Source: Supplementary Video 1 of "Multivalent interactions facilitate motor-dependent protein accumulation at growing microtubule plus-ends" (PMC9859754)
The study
The authors work in vitro with three purified fission yeast (Schizosaccharomyces pombe) proteins that track growing microtubule ends: Mal3 (EB homologue), Tea2 (a kinesin) and Tip1 (CLIP-170 homologue). They use light microscopy, cryo-electron tomography, truncated proteins and simulations to ask how these proteins interact with each other, with and without crowding agents and microtubules.

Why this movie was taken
It belongs to the first tests of Mal3 on its own under crowding. There are no cells. The sample is full-length Mal3, made in E. coli, at 24 µM with 10% (w/v) PEG-6k as the crowding agent; Tea2, Tip1 and microtubules are not part of this test. Imaging is by DIC (transmitted light), so grey shading shows optical relief and there is no fluorescent marker or colour code. The paper calls the round bodies Mal3 condensates. Single panel, 120 frames, scale bar 3 µm. The frame interval and total duration are not stated, and no clock is printed.

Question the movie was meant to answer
What do the Mal3 condensates look like, and how do they behave over time under crowding?

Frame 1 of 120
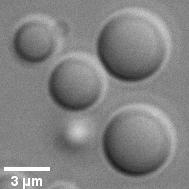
Purified Mal3 has separated into a protein-dense phase and a dilute surrounding solution, with no microtubules, Tea2 or Tip1 to organise it. In fission yeast, Mal3 recognises growing microtubule ends and recruits partners such as Tip1 and Tea2. Like other EB proteins, it is a dimer, with microtubule-binding calponin-homology domains joined by flexible linkers to a coiled coil and an acidic tail. Many weak contacts between such multivalent dimers could hold a dense phase together. PEG takes up volume and favours protein-protein contact, so the test asks whether Mal3 alone can condense, and whether the product is a fluid or a solid aggregate.

Condensates are already well grown: four in-focus bodies measure roughly 3 to 4.5 µm across, each containing a great many Mal3 molecules. Their smooth, circular outlines and featureless interiors fit a uniform material rounded by surface tension, unlike a branched, irregular precipitate. DIC contrast at their edges reports a refractive-index step, as expected for concentrated protein. The middle condensate lies almost against its larger neighbour, yet each keeps its own boundary; a blurred body below it is probably another condensate at a different height. Shape alone cannot prove fluidity; merging and re-rounding after contact would be much stronger evidence.

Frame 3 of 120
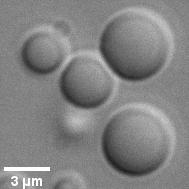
The Mal3 condensates are colliding, but none has fused yet. The middle condensate first drifts against its large neighbour, then shifts along that neighbour's surface. The smallest in-focus condensate then moves almost 1 µm inward to meet it, making a chain of three. The two largest bodies hardly move, as expected if greater drag or contact with the glass holds them. Thermal motion and slight flow probably bring the others together, and PEG depletion would favour keeping them close.

Where the middle condensate meets the large one, their facing edges look flattened, and a narrow bright seam remains between them. This hints at soft, deformable surfaces, though partial overlap at different heights could look similar. Merging requires the thin layer of dilute solution between them to drain and rupture; the seam suggests that has not happened. Sliding after contact also argues against instant, rigid sticking, but fluidity remains unproven.

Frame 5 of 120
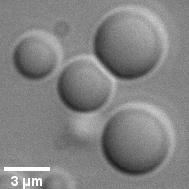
The Mal3 condensates show two kinds of contact: one comes apart, while the other persists without fusing. The smallest condensate separates from the middle one and stays round, with no visible neck or tail pulled between them. Touching is therefore not enough to join them: this contact was probably a weak or near approach, with the separating film of dilute solution still unbroken.

The middle condensate stays pressed to its large neighbour as both shift. Their shared boundary now runs as a longer, straighter facet, strengthening the case for soft, deformable surfaces, although overlap in depth is not fully excluded. The bright seam persists, so the dense phases have not visibly joined; slow film drainage probably holds them at this stage.

The upper large condensate moves about 0.4 µm while the lower one stays put, so the earlier suggestion that both are held was too broad: only the lower one looks anchored.

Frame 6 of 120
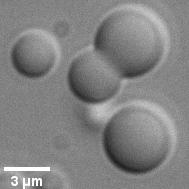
The middle Mal3 condensate has begun to fuse with its large neighbour. The thin film of dilute solution between them has apparently ruptured, because the bright seam is gone and the two dense phases now join through a neck about 2.8 µm wide, broader than the roughly 2 µm facet before it. The neck's sharply concave corners are where surface tension pulls hardest, so protein is probably flowing there to widen the bridge and reduce total surface. The smaller partner moves about 0.8 µm inward while the larger one barely shifts.

Overlap at different heights is now unlikely, since neither outline continues through the other and only a soft shading step remains, as expected from a saddle-shaped neck. This is the first strong evidence of liquid-like behaviour; full re-rounding is still to come. Drainage was slow and bridging took at most one frame interval, so the film, rather than a rigid interior, probably delayed fusion.

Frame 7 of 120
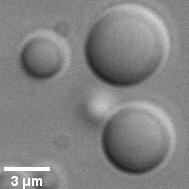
The two Mal3 condensates have finished fusing, and the product has almost relaxed into a sphere. The neck, its concave corners and the internal shading step are all gone, leaving one smooth body about 5.4 µm across. It is still about 6% longer along the line that joined the partners than across it, so a last trace of elongation remains. Spheres of roughly 4.7 and 3.7 µm should together make one of about 5.4 µm, so the merger approximately conserves volume and neither partner has simply drifted away. Surface tension probably drove this, pulling protein through the neck to reduce surface area.

This is the re-rounding that was missing: the dense phase behaves as a liquid on this timescale, not as a gel or solid aggregate. Rounding was nearly complete one frame interval after the neck appeared, whereas the film held for several, so drainage was the slow step. Without the frame interval, viscosity and surface tension cannot be estimated.

The smallest condensate drifts about 0.6 µm toward the product and shifts focus, probably changing height, but does not touch it; the lower large one stays put.

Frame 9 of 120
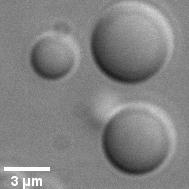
The merged Mal3 condensate completes its rounding and stays a single sphere, and no new fusion occurs. The slight elongation left after the merger disappears within one further frame interval, as surface tension would finish it, and the outline then holds at just over 5 µm with no trace of the old junction.

As it rounds, the merged condensate shifts about 0.4 µm and comes to rest where its larger partner had been, about 1 µm from the pair's shared centre of volume when the neck formed. Surface tension alone would leave a free pair at that shared centre, so the larger partner was probably held at that spot, perhaps by the glass, and pulled the smaller one in. The lower large condensate also stays in place.

The smallest condensate drifts about 0.6 µm closer, by a wavering path that suggests thermal motion, leaving a gap of about 1 µm; both outlines stay round. The out-of-focus body beside the lower condensate shifts closer in projection and blurs further, probably changing height; the intact rim of its neighbour gives no sign of fusion.

No in-focus condensate visibly grows or shrinks, so fusion is the only coarsening seen so far.

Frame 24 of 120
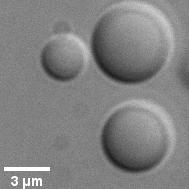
The Mal3 condensates keep meeting without merging, so coarsening pauses although the dense phase is liquid. The smallest condensate approaches the merged one almost to contact, lingers there for a few frames, retreats while its focus changes, then returns to within about 0.4 µm. This back-and-forth in all three dimensions looks thermal, and probably never presses the two surfaces together long enough for the film between them to drain. The faint spot beside it is no bud, because it stays fixed as the condensate moves across it.

The blurred body crosses the lower condensate in projection and emerges on its far side, leaving that neighbour round and unchanged in size. It therefore probably passed at another height, confirming that overlap need not mean contact. Its one-way path suggests flow at that depth. The two large condensates meanwhile only jitter by 0.1 to 0.2 µm about fixed positions, which fits both being held near the glass.

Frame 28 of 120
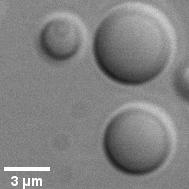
The smallest Mal3 condensate again almost touches the merged one, then escapes without fusing. It moves in until the two outlines nearly meet, losing focus as it changes height, then backs off and ends about 1.4 µm from its starting place. With no lasting facet or neck, the surfaces probably never pressed together long enough for the film between them to drain. Any depletion attraction from PEG was too weak, or acted over too short a range, to hold it. It stays round throughout, and its apparent narrowing accompanies the focus change, so it gives no sign of losing protein.

The two large condensates jitter by about 0.2 µm, not in step, so this is not the whole sample shifting. The jitter does not add up to a net drift as free diffusion would: the lower one keeps returning to the same place, so it is probably held there, perhaps at the glass. The blurred body beside the merged condensate sharpens and comes further into view; if it is the one that crossed earlier, this weakens the case for steady one-way flow.

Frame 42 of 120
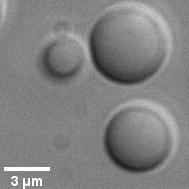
The smallest Mal3 condensate stays against the merged one for about three frames and still does not fuse, so coarsening remains paused. It drifts in until the outlines meet and the merged condensate's facing rim looks straightened; their centres come within about 4.0 µm, slightly less than the two radii together. The surfaces may therefore be pressing flat, as in the first pair, with the film of dilute solution surviving. The smallest one is out of focus, however, so it may instead overlap its neighbour from a slightly different height. It then backs off and moves partway around the merged condensate, ending about 0.3 µm away and 1.2 µm from its starting place, round and with no neck.

Its departure uncovers the faint fixed spot, so the dark mark near its upper rim was that spot, not structure within the protein.

The condensate at the edge of view sharpens into a smooth, round outline, moves from beside the merged body toward the lower one, and leaves view, reappearing once. This reversing path suggests thermal motion more than steady flow. The two large condensates keep their sizes and barely shift, so neither fusion nor measurable exchange through solution is enlarging them now.

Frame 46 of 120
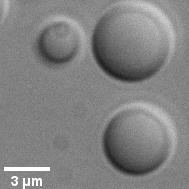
The smallest Mal3 condensate makes another near-contact with the merged one and escapes, so no new fusion occurs. It first swings in until only a narrow bright seam separates the two. Their facing edges look slightly straightened there, but overlapping DIC halos could produce the same look, so this is weak evidence that the surfaces pressed together. Within one frame interval it backs away, and it ends roughly 0.6 µm off, about 0.9 µm from where it began. The earlier pair stayed pressed together over several frames before joining, so this encounter was probably too brief for the film of dilute solution to drain.

The condensate then passes across the faint fixed spot. The dark patch seems to move through its interior only because the condensate itself shifts, so it is not a vacuole or a second phase within the protein. The two large condensates jitter by about 0.2 µm and keep their sizes, consistent with thermal motion and no measurable coarsening.

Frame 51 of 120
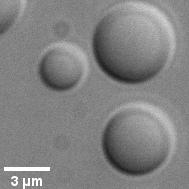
The smallest Mal3 condensate slips past the merged one and escapes again, so a liquid dense phase still does not guarantee fusion at each encounter. It edges in until its outer rim nearly meets its neighbour, then moves along that neighbour's flank and away, covering about 1.7 µm in uneven steps and ending roughly 0.7 µm off. No flattened facet or neck forms, so the film of dilute solution probably never thins enough to rupture. The steps and the return to sharp focus fit thermal motion that includes changes in height.

Once clear of the fixed spot, the condensate's interior looks uniform and the spot stays behind, supporting a single protein-rich phase without inclusions. A further large condensate drifts about 1 µm into view at the far side, still well away from the smallest one; this adds a possible fusion partner. The two resident large condensates barely shift and keep their sizes, so no coarsening is measurable here.

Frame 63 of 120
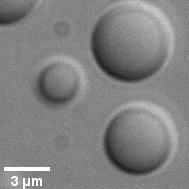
The smallest Mal3 condensate makes one more failed approach to the merged one. It closes to a very narrow gap, retreats with its rim blurring as it changes height, then drifts away to about 1.2 µm. It stays round, with no neck or lasting flat facet, so the film of dilute solution probably never ruptures. Repeated escapes also argue against strong surface stickiness under this PEG level.

Mobility differs more than size alone predicts. The smallest condensate ends about 0.9 µm from its start, while the two resident large ones shift only 0.1 to 0.2 µm and keep returning to the same places. For free Brownian spheres, this size difference should change displacement by only about 1.3-fold. The large condensate at the far edge of view, however, moves about 1 µm, so size is not what stops the residents; they are probably held, most likely at the glass. That mobile condensate passes sideways without nearing the smallest, so the fusion partner raised earlier has not come into play. The resident condensates keep their sizes, so coarsening remains paused.

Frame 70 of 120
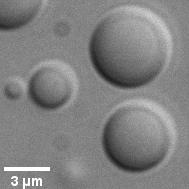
A much smaller Mal3 condensate, about 1.3 µm across, enters the focal plane and comes within roughly 0.3 µm of the one called smallest until now, without joining it. The newcomer is a bright blur at the edge of view, then sharpens into a shaded sphere over a few frames as it moves inward. This fits an existing droplet changing height, rather than protein nucleating or growing there; its dense interior bends light, which explains the bright blur out of focus. A second blurred body, probably another condensate at a different height, moves about 3 µm in a mostly steady direction, suggesting flow there, although small droplets also diffuse faster.

The merged condensate sits about 0.4 µm nearer the lower one in the last view than at the start, but it was close to its usual place one frame earlier, so this looks like a large jitter about a held position. Both stay round and keep their sizes, so small droplets now coexist with large ones without visible fusion or measurable exchange.

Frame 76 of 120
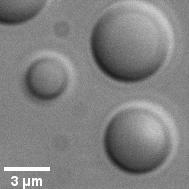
The roughly 3 µm Mal3 condensate has almost certainly absorbed the small droplet beside it, ending the pause in coarsening. The 1.3 µm newcomer closes its gap and meets the larger one's edge, with a bright spot at the junction; one frame later it is gone, leaving a smooth, round outline. In that same frame the larger condensate becomes about 0.08 µm wider and stays so, the gain expected from taking in a droplet of about that volume, while the two residents keep their sizes. Passing behind its neighbour or leaving focus would not enlarge it. No neck is caught, so joining and rounding took less than one frame interval; surface tension rounds smaller liquid bodies faster, so this is plausible.

The blurred body reaches the lower condensate and fades; a bright patch later appears within that condensate's outline. This is probably the same or another droplet refracting light at a different height, not a new internal phase. The merged condensate is back at its usual place, with its gap to the lower one reopened, so their approach was brief.

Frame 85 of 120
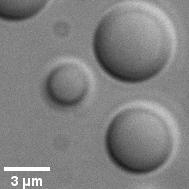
The smallest well-focused Mal3 condensate wanders back toward the merged one without meeting it, so no new fusion is visible. It hesitates, then moves about 1.4 µm in uneven steps, narrowing the gap to just under 1 µm. It stays round, while the two large residents shift by only 0.1 to 0.2 µm; the steps fit thermal motion, with the residents still held in place.

Its move also supports the absorption of the 1.3 µm droplet: no droplet is uncovered where the two met, so it was not hiding behind its neighbour, and the condensate keeps the slight extra width it gained when the droplet vanished, as a lasting merger requires.

The bright patch slides across the lower condensate toward its rim, and a similar blur then appears just outside before fading. The condensate's interior is left uniform, which strengthens the reading of a droplet at another height bending light, rather than a second phase within the protein.

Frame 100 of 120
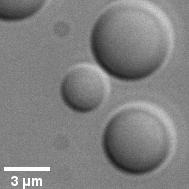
The smallest well-focused Mal3 condensate has settled against the merged one, perhaps the start of a new fusion, but the two dense phases have not joined. It swings in until only a narrow gap remains, backs away while its rim blurs, then returns and stays close in the later views as it works down its neighbour's flank, ending about 1.2 µm from its start. Such stop-and-go motion fits diffusion, and lingering gives the film of dilute solution more time to drain than the quick escapes did.

Its outline sharpens as it closes in, so the pair now probably lie at more similar heights, making this a better candidate for real contact than several earlier passes. Both boundaries remain visible where they meet, with no neck; the facing edge may be slightly straightened, but overlapping DIC halos could mimic that. The lower condensate is still almost 1 µm away. Both residents shift only about 0.2 µm and keep their sizes, so no coarsening is measurable.

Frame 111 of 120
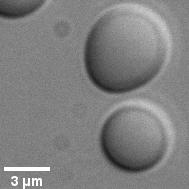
The smallest well-focused Mal3 condensate has fused with the merged one, the second fusion caught in progress, and the product is still relaxing. It first wedges between the two large residents, almost touching both, then backs away from the lower one but stays beside the merged one. Over the last few frames before joining it presses closer, and the facing edges straighten along a bright seam, probably a film of dilute solution draining between soft surfaces, although changing focus makes the facet less certain.

Within a single frame interval the seam and separate small body are gone, replaced by one egg-shaped body bulging toward where the small partner lay, with no internal boundary. It is about 1.2 times longer than wide. The small partner's higher curvature gives it higher internal pressure, so its protein probably flowed into the larger one. Surface tension should now round the egg; conserved volume predicts a sphere about 5.6 µm across. The long contact and rapid joining again point to film drainage as the slow step. The bulge narrows the gap to the lower condensate, which stays round and separate.

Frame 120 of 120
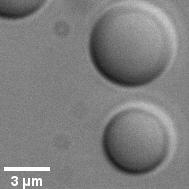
The fused Mal3 condensate has relaxed to a sphere, completing another liquid-like merger. The bulge left by the small partner draws in and is gone within one frame interval of the egg shape, probably because surface tension drives protein to flow until surface area is minimal. The product is about 5.6 µm across, as predicted if volume is conserved, and its uniform interior shows no trace of the old boundary. It then keeps this shape, shifting only slightly.

Retraction of the bulge and a small displacement of the product reopen the gap to the lower condensate from about 0.4 to 0.9 µm, so that neighbour stays separate and unchanged in size.

Mal3 alone, under PEG, therefore forms a fluid dense phase that remains able to fuse and re-round to the end of the movie, with no visible hardening. It coarsens through occasional fusion: two events caught in mid-merger and one inferred from a droplet's disappearance and its neighbour's matching growth. Encounters and film drainage probably set the pace; slower exchange through solution is not excluded.

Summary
Purified Mal3 at 24 µM with 10% PEG-6k forms a dense liquid phase surrounded by dilute solution, without microtubules, Tea2 or Tip1. Many weak contacts between Mal3 dimers probably hold it together, with PEG favouring them. Condensates a few micrometres across are already present at frame 1. Two press together over frames 2–5, join through a neck at frame 6, and form one nearly round body by frame 7 that is fully round by frame 8, about 5.4 µm across, roughly conserving volume. Surface tension probably drives this rounding, after the film of dilute solution between them drains and breaks.

Coarsening then stalls: a 3 µm condensate repeatedly approaches the merged one and escapes, once after about three frames of apparent contact (frames 37–39). At frames 71–72 it almost certainly absorbs a 1.3 µm droplet: no neck is caught, but the droplet vanishes as its neighbour grows by the expected amount. The 3 µm condensate settles beside the merged one by frame 100, is still separate at frame 110, forms one egg-shaped body with it at frame 111, and the product is round, about 5.6 µm across, by frame 112. Real time is unknown because no frame interval is given.

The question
The movie clearly answers what the Mal3 condensates look like: smooth, round bodies with uniform interiors (frames 1, 46 and 120). It also clearly shows liquid-like behaviour: they drift, meet, fuse and re-round (frames 5–8 and 110–112). Late fusion argues against extensive hardening during the recording. Most encounters do not end in fusion (frames 9–63).

The answer is partial for dynamics. Without timing, viscosity and surface tension cannot be estimated, and three fusions in one field give no reliable rate. DIC does not measure molecular exchange. The movie has no PEG-free comparison, so it cannot show that crowding is required, or what happens in cells. In one study the mammalian homologue EB1 also formed droplets with PEG, but not without it at up to 10 µM (PMC12661437).

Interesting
1. Contact can persist before fusion, or end without it, but rounding takes only one or two frame intervals (frames 2–8, 37–39 and 100–112). A drainage barrier, perhaps including charge repulsion from Mal3's acidic tail, could limit coarsening. Confidence is moderate for the barrier, low for the tail. Optical-tweezer fusion with varied salt and tail-deleted Mal3, imaged faster, would test this.

2. The two large condensates seem held in place rather than only slowed. Over 40 frames the lower one strays no further than in one frame (about 0.13 µm), while the 3 µm condensate wanders about 2 µm; after the first fusion the product settles where its larger partner had been. They stay round in projection, so they may be pinned to glass with little wetting. Confidence is moderate; DIC in one plane cannot show contact shape. Confocal z-stacks and different glass coatings would test it.

3. The 3 µm condensate survives beside larger ones without measurable shrinkage: its diameter holds within about 1% over frames 1–71, then steps up at frame 72 when the droplet vanishes. Size therefore changes mainly by fusion, and exchange-driven ripening is too slow to see here. Confidence is moderate, since the duration is unknown. Timed volume tracking of isolated droplets, saturation-concentration measurements and FRAP on labelled Mal3 would separate slow ripening from slow molecular exchange.

